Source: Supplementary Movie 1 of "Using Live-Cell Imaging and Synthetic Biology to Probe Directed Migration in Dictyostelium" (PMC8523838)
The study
A review with practical advice on imaging, chemically induced dimerization (CID), optogenetics and image analysis for changing the activity of single molecules in living Dictyostelium discoideum cells and measuring effects on signalling and motility.

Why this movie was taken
It is the worked example of a CID experiment. An AX3 cell expresses an unlabelled plasma-membrane anchor, cAR1-FKBP-FKBP, and the actuator mCherry-FRB-RacGEF1ΔN (magenta), a truncated activator of Rac1. Rapamycin makes FKBP and FRB bind each other; the system is designed to act on RacB and Rac1A. Green is transmitted light, not a fluorescent marker. Single panel, scanning confocal. The printed clock runs from -06:11 to 17:45, apparently min:s (units not stated), so about 12 s per frame over 121 frames; 00:00 is rapamycin addition. Scale bar 5 µm, as printed in the frames.

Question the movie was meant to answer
Does the distribution of the actuator change after rapamycin is added, and do the cell's shape and protrusions change or stay the same?

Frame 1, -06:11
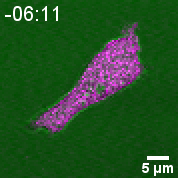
This Dictyostelium amoeba has not yet received rapamycin, and its Rac activator is still in the cytosol, away from its targets. Dictyostelium crawls by building branched actin at protrusions while myosin II contracts the rear and sides. Rac GTPases help set where actin assembles: GEFs such as RacGEF1 load them with GTP at the membrane, and active Rac then works through effectors such as the SCAR/WAVE complex and Arp2/3. Here the GEF fragment carries FRB, and the unlabelled receptor cAR1 carries two FKBPs around the plasma membrane. Rapamycin should bridge the two, bringing the GEF to RacB and Rac1A over the whole surface, which tests whether Rac activation without spatial bias is enough to reshape the cell.

mCherry-FRB-RacGEF1ΔN fills the cell body from end to end with no continuous rim, as expected of a soluble protein; the pixel-scale speckle is probably detector noise. A few small gaps near mid-cell are probably vacuoles or other organelles that exclude it. The cell is strongly polarised in shape, roughly 34 µm long, broad at one end and narrow at the other. Thin, faint projections extend from the broad end, probably the front, and the narrow end is also ragged, so one frame cannot settle its direction.

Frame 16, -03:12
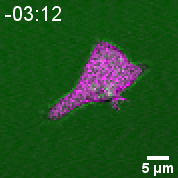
The cell is remodelling its protrusions spontaneously, which sets the pre-rapamycin baseline. Its broad end behaves as the front: over about two minutes it pushes out a thick lobe that fills with cytosol, then withdraws it, while thin projections appear and disappear at the other corners. The narrow end first thins to a faint strand as cytosol leaves it, then refills as a blunt stub a few micrometres closer to the body. Front and rear are thus biased but not fixed, and the cell shortens to roughly 25 µm with little net travel. Competing patches of Rac-driven actin assembly, with myosin II contraction pulling in the losers, probably explain this, though neither is labelled here.

A new small tuft now projects from the flank. mCherry-FRB-RacGEF1ΔN still fills the cytosol without a continuous rim, so these protrusions form without visible recruitment of the actuator. A gap near that flank enlarged and then largely vanished, possibly a contractile vacuole emptying, or an organelle leaving the confocal plane.

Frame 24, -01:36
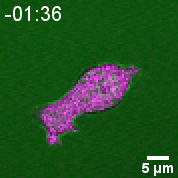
The cell is shifting its protrusive activity toward the end that had looked like its rear. In the last half minute or so, the narrow end changes from a faint, ragged strand into a cytosol-filled lobe about twice its earlier width, with blunt projections at its corners. Meanwhile the broad end loses its angular upper corner, which withdraws roughly 5 µm, and rounds up. A flank lobe and a lobe at the broad end each largely retract within about 12–24 s. The earlier front and rear assignment was therefore too firm: both ends can protrude, and this may be the start of a reversal. Shifting Rac and actin activity, with myosin II contraction helping move cytosol toward the new lobe, is a likely cause, though neither is labelled.

mCherry-FRB-RacGEF1ΔN enters these lobes with the cytosol and still forms no continuous rim, so such switching occurs without visible recruitment. Gaps recur in the body, consistent with contractile vacuoles but also with organelles crossing the confocal plane.

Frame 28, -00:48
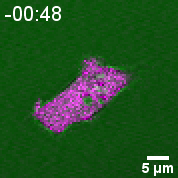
Both ends of the cell keep protruding and neither wins, so the reversal I suggested has not become directed movement. The former rear first broadens and sends out a thin, curved projection. About 12 s later a rounded lobe with a small excluded spot occupies that corner, and by now this has shrunk to a short, thin spike. A macropinocytic cup folding over and closing could look like this, but so could a ruffle curling and retracting. The broad end rounds up, stretches into a tapered lobe, then shortens and raises a new protrusion from its upper corner, leaving a blunt, nearly rectangular cell. Rival Rac–actin patches would explain the rapid turnover.

mCherry-FRB-RacGEF1ΔN remains cytosolic, filling thick lobes without a sustained rim. A roughly 2 µm round gap in mid-cell is consistent with a contractile vacuole. Rapamycin is still to come; the "-00:00" printed between -01:12 and -00:48 evidently means -01:00.

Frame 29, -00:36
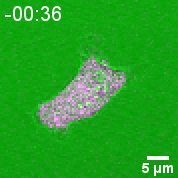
The cell is still exploring from both ends in its last seconds before rapamycin, and neither end has taken over. At the broad end, a faint, textured projection now reaches roughly 5 µm beyond the upper corner, showing in transmitted light with little or no mCherry. It is probably a thin, actin-rich ruffle or lamella holding too little cytosol to register, or one lying partly out of the confocal plane. The edge between the two broad-end corners has become more concave. At the opposite end the short spike has gone and the corner is blunter, while a small faint fringe appears at the neighbouring corner, so protrusions are still replaced within about 12 s.

The round mid-cell gap is no longer distinct, which fits a contractile vacuole discharging but also an organelle leaving focus. mCherry-FRB-RacGEF1ΔN remains cytosolic without a rim; the cell's paler look comes from brighter transmitted light across the whole field, so it is not evidence of actuator loss.

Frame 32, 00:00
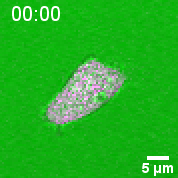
At the moment rapamycin is added, the cell has just pulled in both ends and become compact, about 20 µm long. Its upper broad-end corner first pushed out a cytosol-filled lobe about 7 µm long and 5 µm wide, where the faint projection had been. That projection was therefore probably the start of a pseudopod, thin or out of plane. The lobe then tapered and withdrew about 6 µm within 24 s. The opposite end sent out a small side projection, advanced as a blunt lobe, then retracted about 4 µm in the last 12 s. Local actin disassembly and myosin II contraction probably drive these withdrawals. They began before addition, so the compact shape is not evidence of a Rac response.

A round gap of about 2.5 µm at the lobe's base largely vanished within 12 s, again fitting contractile vacuole discharge. mCherry-FRB-RacGEF1ΔN remains cytosolic without a rim: rapamycin has yet to produce visible recruitment.

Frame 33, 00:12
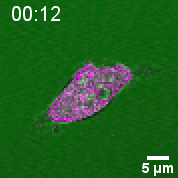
The Rac activator is probably beginning to leave the cytosol, although no clear rim is visible yet. Cytosolic mCherry-FRB-RacGEF1ΔN falls by about a quarter within 12 s while signal just inside the edge hardly changes. The edge-to-interior ratio rises to 0.98, slightly above anything before addition (mean 0.84, highest 0.89). Imaging settings evidently changed at the same step, since transmitted light dims across the field, so part of the fall may be technical; a simple drop in gain would not change the ratio, but a small focus shift might. An early start would fit a small drug crossing the membrane quickly and bridging FKBP and FRB.

The cell is also extending again from its compact shape. At the broad end, the lower corner swells about 1–1.5 µm into a rounded, cytosol-filled lobe while the upper corner shrinks to a small point, making the edge between them concave. Faint texture reaches several micrometres beyond the lobe and less far beyond the narrow end, perhaps thin, actin-rich projections or ones out of the confocal plane. This matches the pre-rapamycin switching in size and speed, so it needs no Rac response to explain it.

A small gap near the flank has become a clear, round compartment of about 2 µm, consistent with a contractile vacuole filling, though focus could also sharpen it.

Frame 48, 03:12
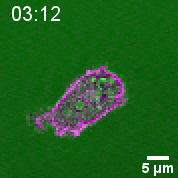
Rapamycin is now bridging FRB to the FKBPs on cAR1, moving the Rac activator from cytosol to plasma membrane. The edge-to-interior ratio of mCherry-FRB-RacGEF1ΔN, about 0.84 before addition, reaches 1.1 at 00:24, 1.3 at 00:36 and 1.4 by 01:00, when a rim outlines most of the cell. By 02:36 cytosolic signal has fallen to about half its value at addition, then changes little to 03:12. It had been flat for six minutes before, so bleaching explains little of this, and bleaching would not build a rim. The gradual rise probably reflects rapamycin entering the cell, since the protein itself should diffuse to the membrane within seconds. (Labels of 00:00, 01:00 and 02:00 after 00:48, 01:48 and 02:48 evidently mean 01:00, 02:00 and 03:00.)

Recruitment includes the quiet flanks, as expected of a uniform anchor; brighter corners and tufts may be folded membrane. The narrow end sends out a bulb about 5 µm wide on a thin neck by 01:00, stretching the cell to nearly 30 µm. The broad end then draws in, trailing a straight, mCherry-poor fibre about 6 µm long, probably a retraction fibre, and the cell is about 20 µm long by 02:12. From 01:36 small tufts rise along several edges, and by 03:12 a side lobe extends from the narrow end. Unbiased Rac–actin activation could explain this, but similar compaction and switching occurred before rapamycin, so recruitment is clear while a shape response is not yet established.

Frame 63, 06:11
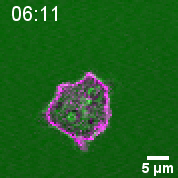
The cell loses its long axis while the Rac activator stays locked at its membrane. mCherry-FRB-RacGEF1ΔN keeps a nearly continuous rim through every shape change, so recruitment is sustained. By 03:47 the ragged side lobe has gone and the cell is a 23–24 µm spindle. The former narrow end then broadens and rounds, while the former broad end tapers and carries a small tuft. The cell is already compact at 04:59; the tapered end re-extends at 05:11, is drawn in by 05:23, briefly returns at 05:35 and is mostly gone by 05:47. By 06:11 the cell is a polygon about 15 µm across, with low corners on several sides and one short, actuator-rich projection. Its projected area is little changed, so cytoplasm was redistributed rather than lost.

The length-to-width ratio was 1.5–3.4 before addition and is 1.1–1.5 from 05:23, so this is the first shape change to exceed the baseline. Rac–actin activation all around the cortex could dissolve front–rear bias this way: in other cells, recruiting RacGEF1ΔN triggered actin polymerisation at the periphery within minutes (PMC6413885). Spontaneous turning or myosin contraction remains possible in a single cell. The thickened rim near the projection is probably folded membrane. Round, actuator-poor compartments still appear and fade, consistent with contractile vacuoles.

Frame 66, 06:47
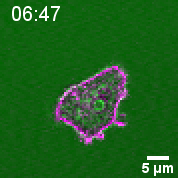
The cell is throwing out protrusions on several sides and quickly discarding most of them, while the Rac activator stays at its membrane. Within 12 s the compact polygon stretches to about 21–23 µm, with actuator-rich tufts at three corners. By 06:35 two of these are gone and the cell is teardrop-shaped, with one narrow projection about 3 µm long. A broad, cytosol-filled lobe then takes over that corner, while two thin projections, probably filopodia, and small knobs appear elsewhere. The polygon itself was a passing phase, but the length-to-width ratio stays at 1.3–1.5, still below anything seen before addition, so the loss of the long axis persists.

mCherry-FRB-RacGEF1ΔN outlines flanks and protrusions alike, yet only some sites extend at any moment. Activator recruitment is therefore not enough to make the whole edge advance together. Local feedback, limited SCAR/Arp2/3 or myosin II tension could choose the winners, though none is labelled. Several sites active together fits widespread Rac activation; other cells with RacGEF1ΔN recruited carried ruffle-like protrusions along the whole perimeter (PMC6413885). Competing protrusions also occurred here before rapamycin.

One round compartment disappears as another becomes distinct near mid-cell, consistent with contractile vacuole cycling or focus changes.

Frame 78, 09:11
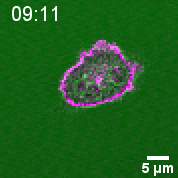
The cell keeps trading protrusions around its edge, then gathers them along one side and shifts its body that way. At 07:11 an actuator-rich tuft reaches about 4 µm from one corner and is largely withdrawn 24 s later. A neighbouring corner folds, extends and ruffles until 07:59, then shrinks as the cell compacts. Between 08:47 and 09:11 the whole cell moves about 6 µm away from that corner; its trailing edge becomes a smooth arc while lobes and ruffles crowd the opposite side. This suggests a new front with a contracting rear, although such a fast, whole-body shift could include loss of grip or stage movement.

mCherry-FRB-RacGEF1ΔN outlines smooth and ruffled edges alike, so recruitment all around the edge has not abolished asymmetry; polarised Rac effectors, actin or myosin II could maintain it.

Several small compartments give way to one of about 2.5–3 µm, which lasts from 07:59 to 08:47 before losing distinctness, perhaps contractile vacuole filling and discharge.

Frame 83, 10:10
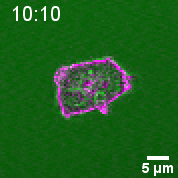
The cell gives up the apparent front it had at 09:11 and returns to short-lived protrusions on several sides. The ruffled side first smooths while one end extends a broad, cytosol-filled lobe, whose edge folds by 09:35 and narrows to a point at 09:46. The lobe regrows at 09:58 as a spike sharpens at another corner and a tuft appears at the opposite end, then lobe and spike withdraw about 2–3 µm within 12 s. By 10:10 a small, actuator-rich projection rises from the formerly smooth trailing edge and the body has shifted back that way, so the 09:11 polarity did not persist.

mCherry-FRB-RacGEF1ΔN keeps its rim throughout. Broad Rac activation may make new sites easy to start without giving any a lasting advantage, though the pre-rapamycin cell switched similarly.

Actuator signal also persists near mid-cell, possibly bound to anchor on internal membranes. A 2.5 µm compartment beside the lobe at 09:23 is gone 12 s later, fitting contractile vacuole discharge or focus change.

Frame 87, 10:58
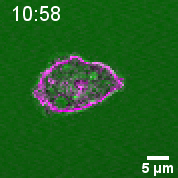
The cell cycles through another round of short-lived protrusions and then stretches, mostly by pushing out one end. The small actuator-rich projection on the former trailing edge is largely gone within 12 s, so it did not found a new front. A tuft at one end also withdraws as the cell compacts to about 16 µm by 10:34. By 10:46 a narrow spike and small knobs rise at other corners, and faint texture fringes one end. That end then advances roughly 4–5 µm in 12 s while the opposite end pulls back only slightly and the spike vanishes, leaving a spindle about 21 µm long. The fringe may have been the start of this advance, with Rac-driven actin or pressure-driven cytoplasmic flow probably extending it.

mCherry-FRB-RacGEF1ΔN stays at the whole rim, so sustained recruitment still permits elongation. It neither locks the cell compact nor selects a lasting front.

A 2 µm compartment beside the lost projection vanishes, and another of about 3 µm becomes distinct near the advancing end, consistent with contractile vacuoles.

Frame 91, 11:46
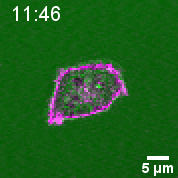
The cell undoes its stretch almost at once, then anchors its activity around one corner that outlasts the others. By 11:10 the end that had advanced has drawn in about 1.5 µm, leaving a 2 µm knob, while the opposite end pulls back about 3 µm. Beside the knob, an actuator-rich corner juts out some 3 µm. It stays nearly in place through 11:46 as the knob vanishes and other corners form and fold, so it may be held by adhesion, with the dense mCherry-FRB-RacGEF1ΔN probably marking folded membrane rather than stronger recruitment. The opposite end regrows about 2–3 µm where faint fringe had appeared 12 s earlier, supporting fringe as an early protrusion, and by 11:46 carries a short spike.

The activator still outlines the whole edge, so uniform recruitment permits a local site to persist for at least 36 s, but gives no net advance. Feedback or adhesion could sustain it.

The 3 µm compartment is no longer recognisable by 11:10, fitting contractile vacuole discharge or focus change.

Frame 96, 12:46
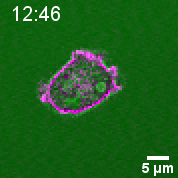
The cell abandons the corner it had held and spends the next minute as a compact body that raises small protrusions on changing sides. The corner is gone by 11:58, in a single 12 s step, so any adhesion holding it was short-lived. The body stays about 15–18 µm long. A point on one flank at 12:10 gives way to thin projections at two opposite ends at 12:22, both lost by 12:34. By 12:46 a ruffled lobe about 3 µm high has risen where low folds appeared 12 s before, with smaller projections at two other sides.

mCherry-FRB-RacGEF1ΔN keeps its rim throughout. Recruited all around, it may support many starts while competition or cortical tension keeps each brief; the lack of the early long axis fits weakened polarity but, in one cell, does not prove it.

A compartment about 4 µm across appears near the edge, then is gone by 12:22. Another enlarges from roughly 1.5 to 2.5 µm over 24 s, consistent with contractile vacuole filling, though focus could contribute.

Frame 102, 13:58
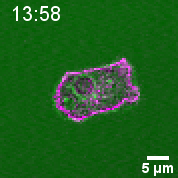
The cell draws in its protrusions, rounds up, then breaks that symmetry again from one end. The ruffled lobe is gone by 12:58, when the cell is a wedge with an actuator-rich tuft at its tip. By 13:10 it is nearly circular and only about 13 µm across, apart from a small tuft, its roundest shape so far. Small tufts then crowd one side while the other stays a smooth arc, and a hooked projection follows on a third side. At 13:46 transmitted light shows a lobe already reaching about 3 µm beyond the mCherry edge of one corner, probably lying outside the confocal section. That end advances about 4 µm in the section in 12 s as the opposite end follows by about 2 µm, giving a 20 µm body with two leading corners.

mCherry-FRB-RacGEF1ΔN outlines the edge throughout, so sustained recruitment accompanies both rounding and re-elongation. Cortical contraction could cause the rounding, and local Rac–actin feedback the recovery.

A 2 µm compartment vanishes by 13:10, as a contractile vacuole might. Another, about 3.5–4 µm and darker in transmitted light, lasts from 13:22 to 13:58, so it is more likely the nucleus or a macropinosome.

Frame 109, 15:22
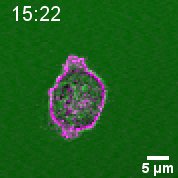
The cell pulls back the stretch it had just made and turns to a new axis, with protrusions at opposite poles. The two leading corners at 13:58 do not consolidate: within 12 s the body shortens from about 20 to 16 µm, and only small tufts remain. One end carries a 2–3 µm folded projection at 14:34 and a smaller tuft at 14:58, then the edge is mostly smooth by 15:10, with the body about 14 µm across. In the next 12 s, lobes about 4 and 3 µm long arise where there had been little sign of them, roughly 70° from the old axis.

Both lobes lack the body's coarse granules, as actin-rich pseudopods often do, though actin is unlabelled. mCherry-FRB-RacGEF1ΔN outlines the whole edge, so simultaneous opposite lobes fit broad Rac activation with weak competition. Similar two-ended activity before rapamycin limits that inference.

The large compartment fades, sharpens near 14:58 and fades again, fitting a nucleus or vacuole crossing the focal plane; its identity remains open.

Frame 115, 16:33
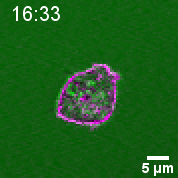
The cell clears both opposing lobes and settles on neither axis, so the two-ended state at 15:22 was brief. By 15:34 one lobe is replaced by a sharp corner, while the other persists as a folded end. By 15:46 both are gone and the body is a smooth oval about 14 by 12 µm. A thin stalk with a rounded tip, carrying little mCherry, then reaches about 3 µm beyond one side; it may be a filopodium-like projection or part of a protrusion outside the confocal section. Within 12 s a lobe advances roughly 2 µm there with the opposite edge stationary, so the stalk may mark where that protrusion began. The lobe folds at 16:10, merges into the body by 16:22, and a low lobe rises beside it by 16:33 as the far side draws in.

mCherry-FRB-RacGEF1ΔN keeps its rim, so where protrusions start probably depends on limits downstream of recruitment.

A 2.5 µm compartment persists from 15:46 to 16:22 without a clear actuator rim, favouring a contractile vacuole over a freshly internalised macropinosome. The larger, darker one beside it also lasts, fitting the nucleus better.

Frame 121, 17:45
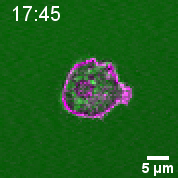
The cell ends the movie compact and still sampling its edge, with no lasting front. By 16:45 it stretches to about 16–17 µm, with folded tufts at one end and a notch at the other; 12 s later the tufts are gone and it is a wedge pointing elsewhere. It rounds with a short spike at 17:09, raises a spur and an opposite ruffled edge at 17:21, and loses most of both by 17:33. At 17:45 an actuator-rich knob projects about 3 µm from a body some 13 µm across, probably folded membrane over a new protrusion.

mCherry-FRB-RacGEF1ΔN has kept its rim since about 01:00, so recruitment is clear and sustained. The early elongated shape has given way to a rounder body: the length-to-width ratio, typically 2.1 before addition, has not exceeded 1.7 since 04:59. Small, scattered protrusions on such a body fit broad Rac activation overriding polarity. One cell without a control cannot prove that.

The 4 µm compartment, round and steady from 17:21, carries about 1.2–1.5 times the mCherry signal of the cytosol around it, favouring the nucleus over a fluid-filled vacuole.

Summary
Dictyostelium moves by localised actin assembly, guided partly by Rac GTPases. Here rapamycin should tether a Rac activator to a receptor anchor around the plasma membrane, activating Rac without a chosen front. Before addition (-06:11 to 00:00), mCherry-FRB-RacGEF1ΔN fills the cytosol at a steady level while the cell, 34 µm long at first, extends and retracts both ends; it is about 20 µm long at 00:00. The cytosol may begin to lose actuator at 00:12. A rim covers most of the edge by 01:00, cytosolic signal has halved by 02:36, and the rim lasts to 17:45. The cell elongates again to nearly 30 µm at 01:00, shortens by 02:12 and loses its long axis from 04:59–05:23. Afterwards it raises tufts, spikes and lobes on changing sides, many lasting only 12–36 s, with brief stretches to 20–23 µm (06:23, 10:58, 13:58) and passing fronts (09:11). It ends rounded, about 13 µm across, with one knob. Actin, myosin II and active Rac were not imaged, so the steps between recruitment and shape are inferred.

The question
The distribution change is answered clearly: the actuator moves from cytosol to the whole plasma membrane, as 00:00 against 01:00–03:12 shows, and stays there (06:47, 12:46, 17:45). Cytosolic signal was flat before addition, and bleaching cannot make a rim. The shape also changes, and lastingly. Median length falls from 26 µm before addition to 19 µm after 04:59, and the length-to-width ratio from 2.1 to 1.4, never above 1.7 again; before addition it was below 1.7 only in a few branched shapes. Area hardly changes. Small protrusions at several edges continue to the end. Net travel was only a few micrometres before and after, so this cell says little about motility. The cause is only partly answered, since competing protrusions and shortening began before rapamycin. Broad Rac activation is a likely cause: in other cells, RacGEF1ΔN recruitment drove actin assembly around the periphery and left cells immobile with ruffle-like protrusions along the perimeter (PMC6413885). One cell without rapamycin-only or GEF-dead controls cannot establish it here. In the paper's Cry2PHR movie, membrane recruitment without a Rac activator brings no obvious shape change, but that cell was compact from the start, so it is a weak control.

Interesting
1. Recruitment around the whole edge does not make the whole edge advance. Downstream limits, such as SCAR/Arp2/3 competition or cortical tension, may select sites. In other cells RacGEF1ΔN recruitment also suppressed the PIP3 reporter, after an early rise (PMC6413885), so lost upstream signalling could be why no protrusion lasts. The observation is firm, the mechanism a guess. Image PIP3, active-Rac and actin reporters together, and repeat with reduced myosin II activity.

2. Mcherry-poor structures seen in transmitted light sometimes precede lobes by about 12 s (10:46, 13:46, 15:46). After addition, stretches of edge with the strongest such texture advanced by more than 1.5 µm in the next 12 s in 31% of cases, against 17% elsewhere, but most large advances had no such warning. Some are probably protrusions already formed outside the confocal section, as at 13:46, rather than actin sheets awaiting cytosol. Fast volumetric imaging of LimE-GFP with a cytosolic marker would test it.

3. A compartment about 4 µm across carries 1.2–1.5 times the mCherry signal of nearby cytosol at 17:21–17:45, while a similar one earlier (13:34–15:34) mostly matched or fell below it. It may be the nucleus, holding GEF that rapamycin has not drawn to the membrane, or signal on anchor-bearing membranes around it. My confidence is low. Label the nucleus and anchor, then track its signal after rapamycin.

